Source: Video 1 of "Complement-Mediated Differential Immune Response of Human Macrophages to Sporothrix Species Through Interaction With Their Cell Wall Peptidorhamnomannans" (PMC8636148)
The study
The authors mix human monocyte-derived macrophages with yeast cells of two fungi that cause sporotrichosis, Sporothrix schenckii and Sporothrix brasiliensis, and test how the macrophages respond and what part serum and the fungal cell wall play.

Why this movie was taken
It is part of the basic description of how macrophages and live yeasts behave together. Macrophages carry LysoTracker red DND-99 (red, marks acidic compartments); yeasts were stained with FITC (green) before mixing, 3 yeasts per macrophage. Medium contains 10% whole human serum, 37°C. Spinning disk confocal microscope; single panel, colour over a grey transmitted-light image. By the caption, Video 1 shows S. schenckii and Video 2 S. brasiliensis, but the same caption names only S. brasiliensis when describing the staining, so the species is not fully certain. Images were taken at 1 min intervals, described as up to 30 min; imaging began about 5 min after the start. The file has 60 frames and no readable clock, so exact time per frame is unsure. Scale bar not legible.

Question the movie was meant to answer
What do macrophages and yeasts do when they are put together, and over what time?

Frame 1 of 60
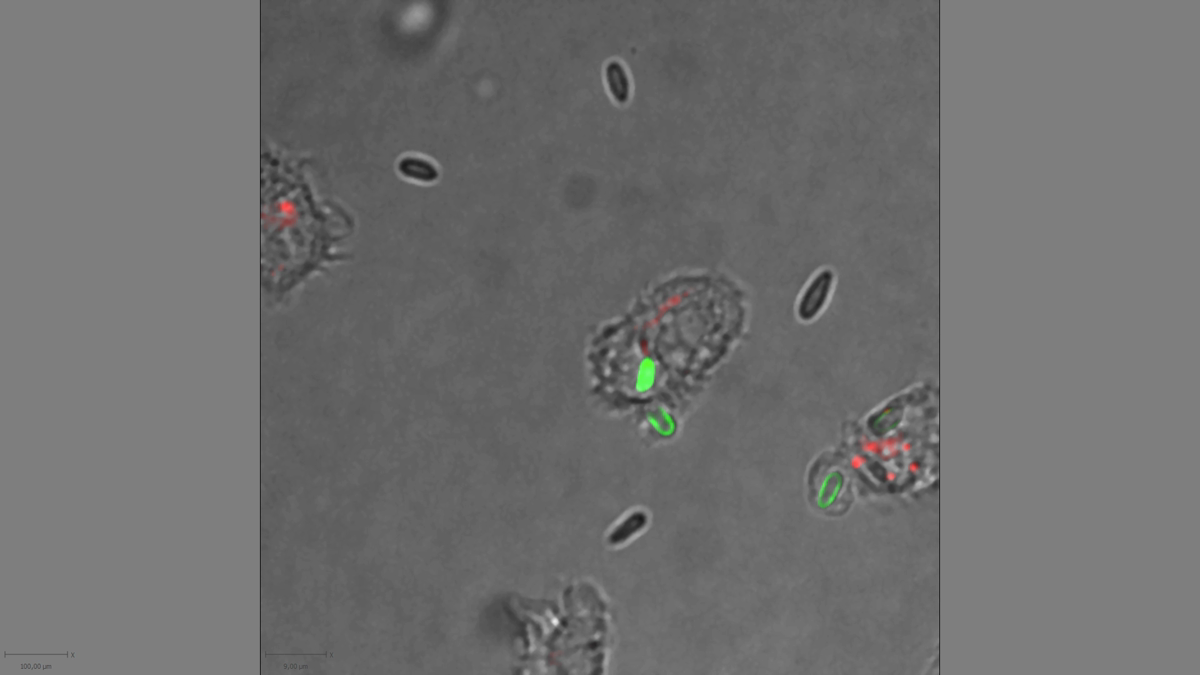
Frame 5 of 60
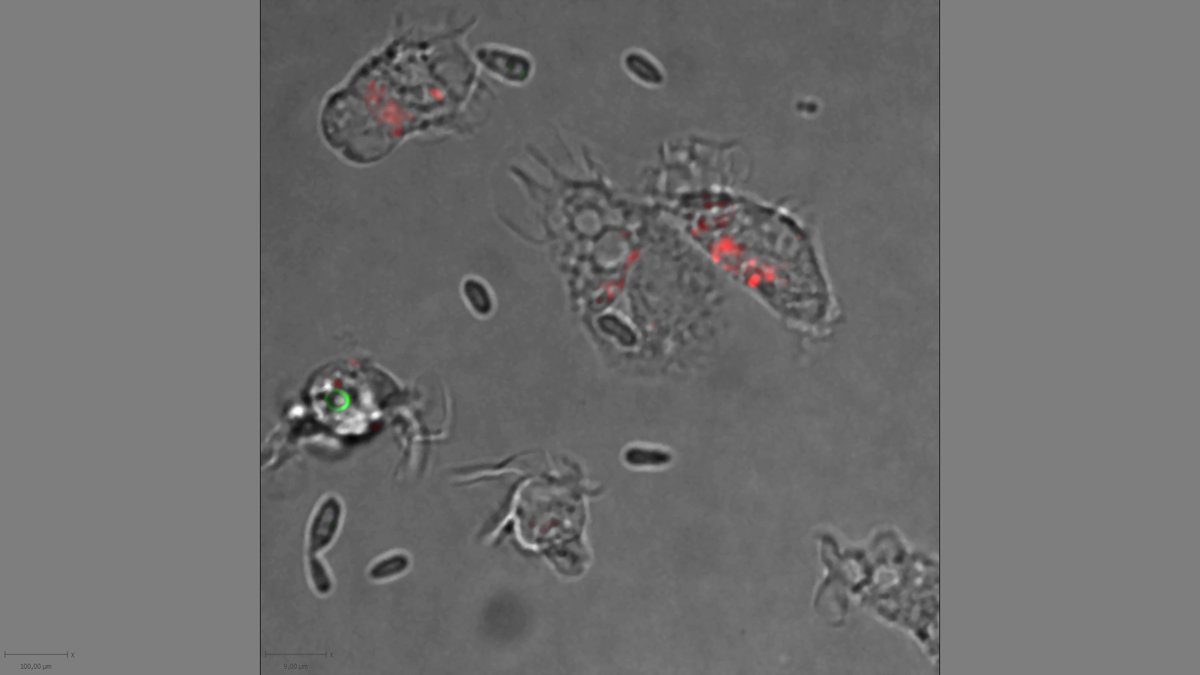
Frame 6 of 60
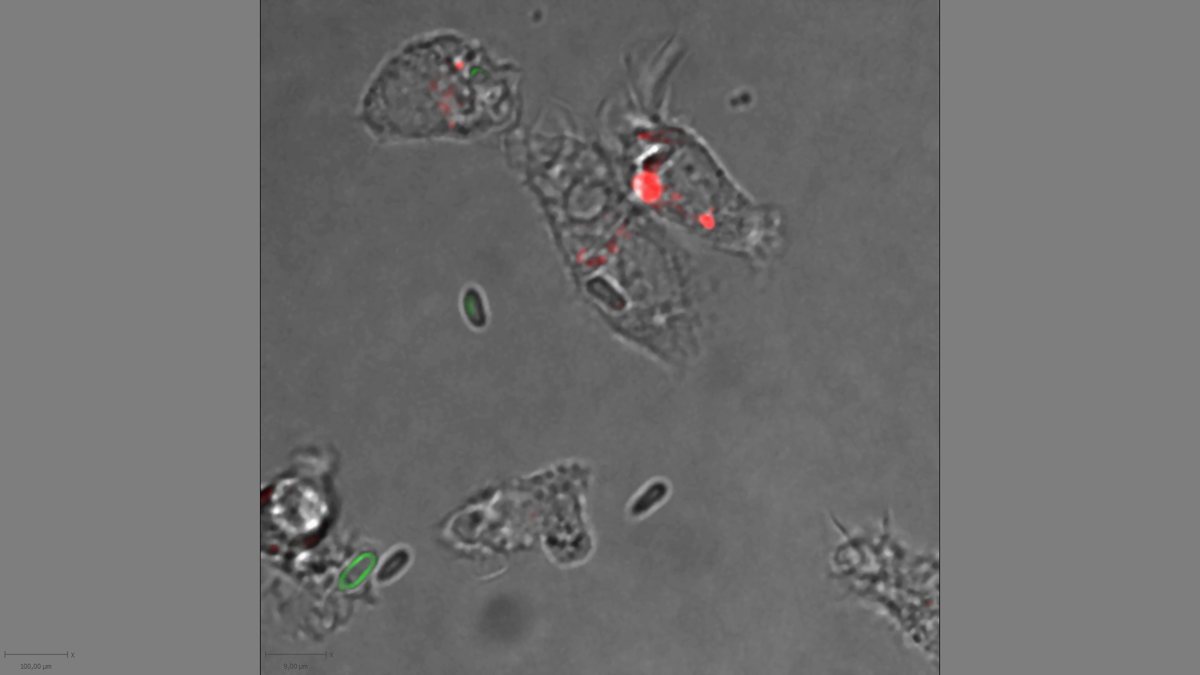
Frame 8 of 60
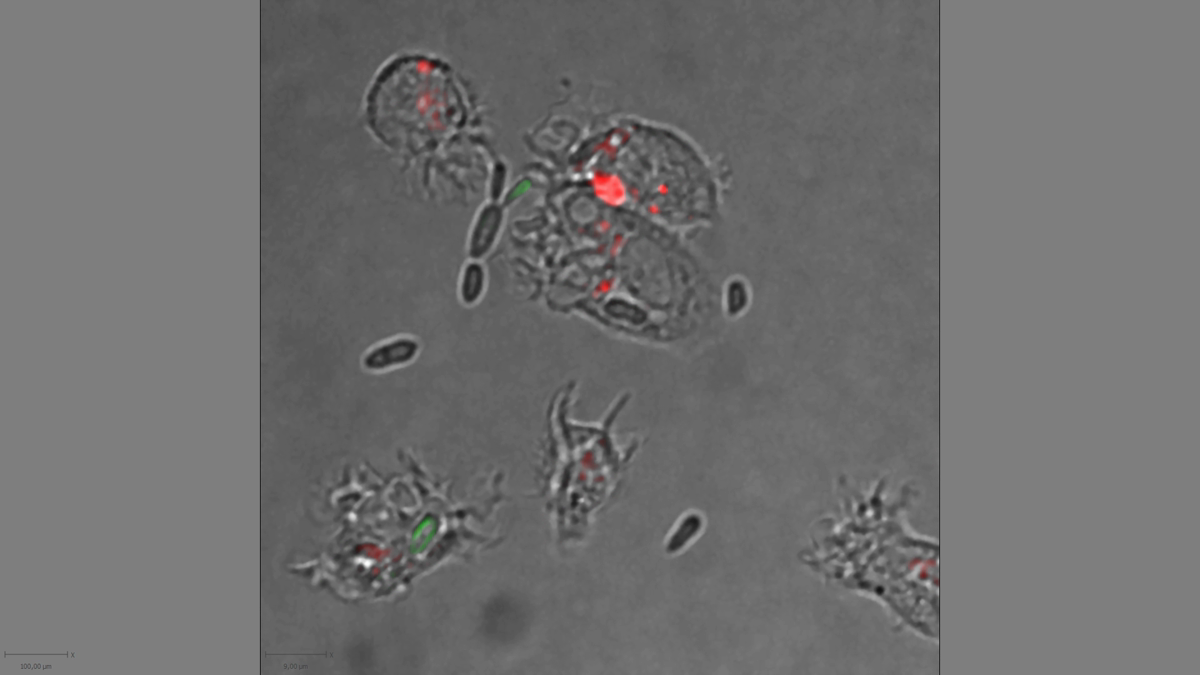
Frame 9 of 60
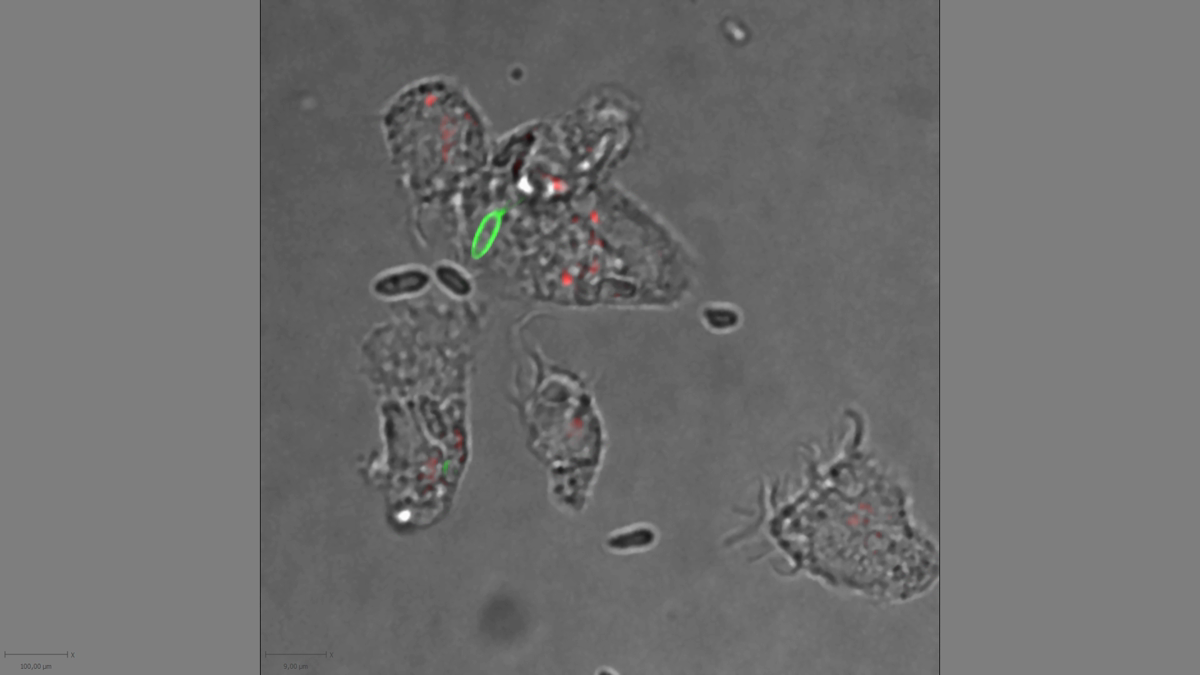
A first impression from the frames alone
A strongly FITC-filled yeast disappears in both channels, leaving specks positive for FITC and LysoTracker. At frame 2 the central cell has two FITC-labelled yeasts, one inside and one at its margin. By frames 4-5 only one yeast body is clear, unlabelled and sharply outlined, and small spots carrying both labels lie along the LysoTracker strand next to it. Acid quenching would dim FITC but should not remove the yeast body from the transmitted-light image. A filled rather than rim-stained yeast was possibly already permeable. One reading is that it broke down or collapsed and its labelled material passed into acidic compartments within about two frames, while its intact neighbour stayed sharp for the rest of the movie. Tilting end-on or moving above the focal plane remains the main alternative.

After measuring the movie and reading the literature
Bright swallowed yeast fades; breakdown is unproven
One brightly dye-filled fungal yeast inside one human macrophage lost almost all its green signal between two frames, but a faint outline stayed for at least one more frame, and similar sudden losses in the other movies came with return of the signal, drift or a change of focus, so the movie cannot show that the yeast was destroyed.

No z-stack, viability dye or pH-insensitive dye exists, so the cause cannot be tested directly. The finding is 1 yeast in 1 macrophage, the only filled yeast in Video 1.

The macrophage begins with two labelled yeasts: one at its edge, stained on the wall, and one inside, bright throughout. The first reader saw the bright one vanish and suggested breakdown. The loss of green is real, the clean disappearance is not. In frame 3 the bright yeast is intact, shaped like a mother with a bud. Its green then falls by over 96% in one frame. In transmitted light it was always a pale tube with dark beads, and in frame 4 a beaded tube is still there. The two-colour specks lie close to spots that held LysoTracker before the loss. In frames 5 and 6 the tube fades, leaving a small vesicle. That change may be real but is faint.

Controls weaken the breakdown reading. A labelled yeast in the next macrophage is lost in the same frame. The intact neighbour lost its green one frame earlier, from rim to dim face to nothing, and stayed sharp. In Video 2 one filled yeast fell to zero and came back bright. In Video 3, 8 of 70 tracked filled bodies lost over 95% in one frame. In 4, green was back nearby within six frames; in the other 4, drift or a focus change is visible. One of these resembles the finding closely: two yeasts carrying both dyes vanish between frames 47 and 48, leaving red specks, as the macrophage rounds.

Several results go against my preferred reading. The Video 1 yeast never returned in 56 frames, and no defocused blob marks its place, unlike the controls. The no-return disc covers the cell's core, not its edges. Quenching is not certain either: the Video 2 yeast stays bright while LysoTracker-positive.

I put movement out of the section, perhaps with dimming, at 52%, quenching in place at 25% and breakdown at 15%. All three are inferred.

The source paper describes contact, uptake and germination; Figures 1, 2, 3 and 5 give hour-scale population data and cannot show this event. The nearest known work shows dead Candida acidifying faster and letting LysoTracker into the body, and a minority of Candida glabrata degraded in acidic phagosomes. What is left as new is at most one Sporothrix example of the same kind. A z-stack with a pH-insensitive wall dye would decide it.

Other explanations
(a) Acid quenching of FITC with the body in place, about 25%. For: red rises as green falls and the outline persists in frame 4; rapid acidification around dead yeast is published (PMC4324242). Against: in 1 of 1 filled yeast followed to the end of Video 2, green stays near-saturated with red 139-161 over frames 52-60, so acid need not abolish it (species may differ). pH untested.
(b) Breakdown or collapse with label passing into acidic compartments, about 15% (lowered from 17% after Video 3). For: pale body from the start, thin beaded remnant in frame 4, loss of tube shape in frames 5-6, a remaining vesicle narrower than a yeast, no return, no defocused blob. Against: the simultaneous loss in another cell, red spots in the outline before the loss, no green seen moving elsewhere, and 0 clear breakdowns among the 8 sudden losses in Video 3 (4 with return of green by measurement only, 4 viewed).
(c) Tilting end-on, about 4%. It should leave a disc of yeast width; a smaller vesicle is seen.
(d) Expulsion or transfer, about 4%. No filled body is detected in frames 4-60, though one out of section would be missed.
(e) A display or excitation change at frame 4 could add to the fall, but the neighbour's loss came earlier and green is back elsewhere in frame 5 (peak 184).

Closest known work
NEAREST, PMC4324242 (passages opened): live imaging of C. albicans with LysoTracker Red and FITC at 1-min intervals. Phagosomes with dead yeast gain LysoTracker faster and the dye penetrates the particle, read as raised wall permeability. Same: FITC yeast becoming LysoTracker-positive within minutes, with dye entering some bodies. Differs: another fungus, mouse macrophages, deliberately killed yeast; no abrupt disappearance in the passages read.
PMC4006850 (passages opened): most live C. glabrata sit in non-acid phagosomes, while a small subset in acidic phagosomes were degraded (their Video S1). Differs: another fungus; I found no minute-scale timing.
PMC9589029 (passages opened): acidification about 2 min after uptake of some fungi. Sporothrix not named as a test species in the passages read.
PMC9163141 (passages opened): release of soluble phagolysosome contents while the particle is retained. A lead only.
PMC3430864 (search abstract only): non-lytic expulsion of C. albicans.
LEFT AS NEW: at most, one Sporothrix example of dye-filled yeast meeting acidic compartments; its rapid breakdown would be new but is not shown.

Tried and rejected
Searched for the filled body elsewhere after frame 3: none. Looked for its green returning: none but a frame-15 patch beside another cell's yeast. A second sharp yeast from about frame 11 is not its reappearance: a free yeast lies at that edge in frames 9-10. Shrinkage of a second filled yeast in Video 2 (1,207 to 402 px, frames 32-35) was not counted: it is clipped by the field edge. Sudden losses in Video 3 as possible repeats: 4 of 8 had green back nearby; of the other 4, one free cluster drifted away, one cell moved off or out of focus and one yeast became a defocused spot, one cell changed focus. The Video 3 tracker includes free yeasts and spot return does not prove identity. Codec hatching under saturated green was smoothed and matched against control patches. Species and frame interval could not be settled.

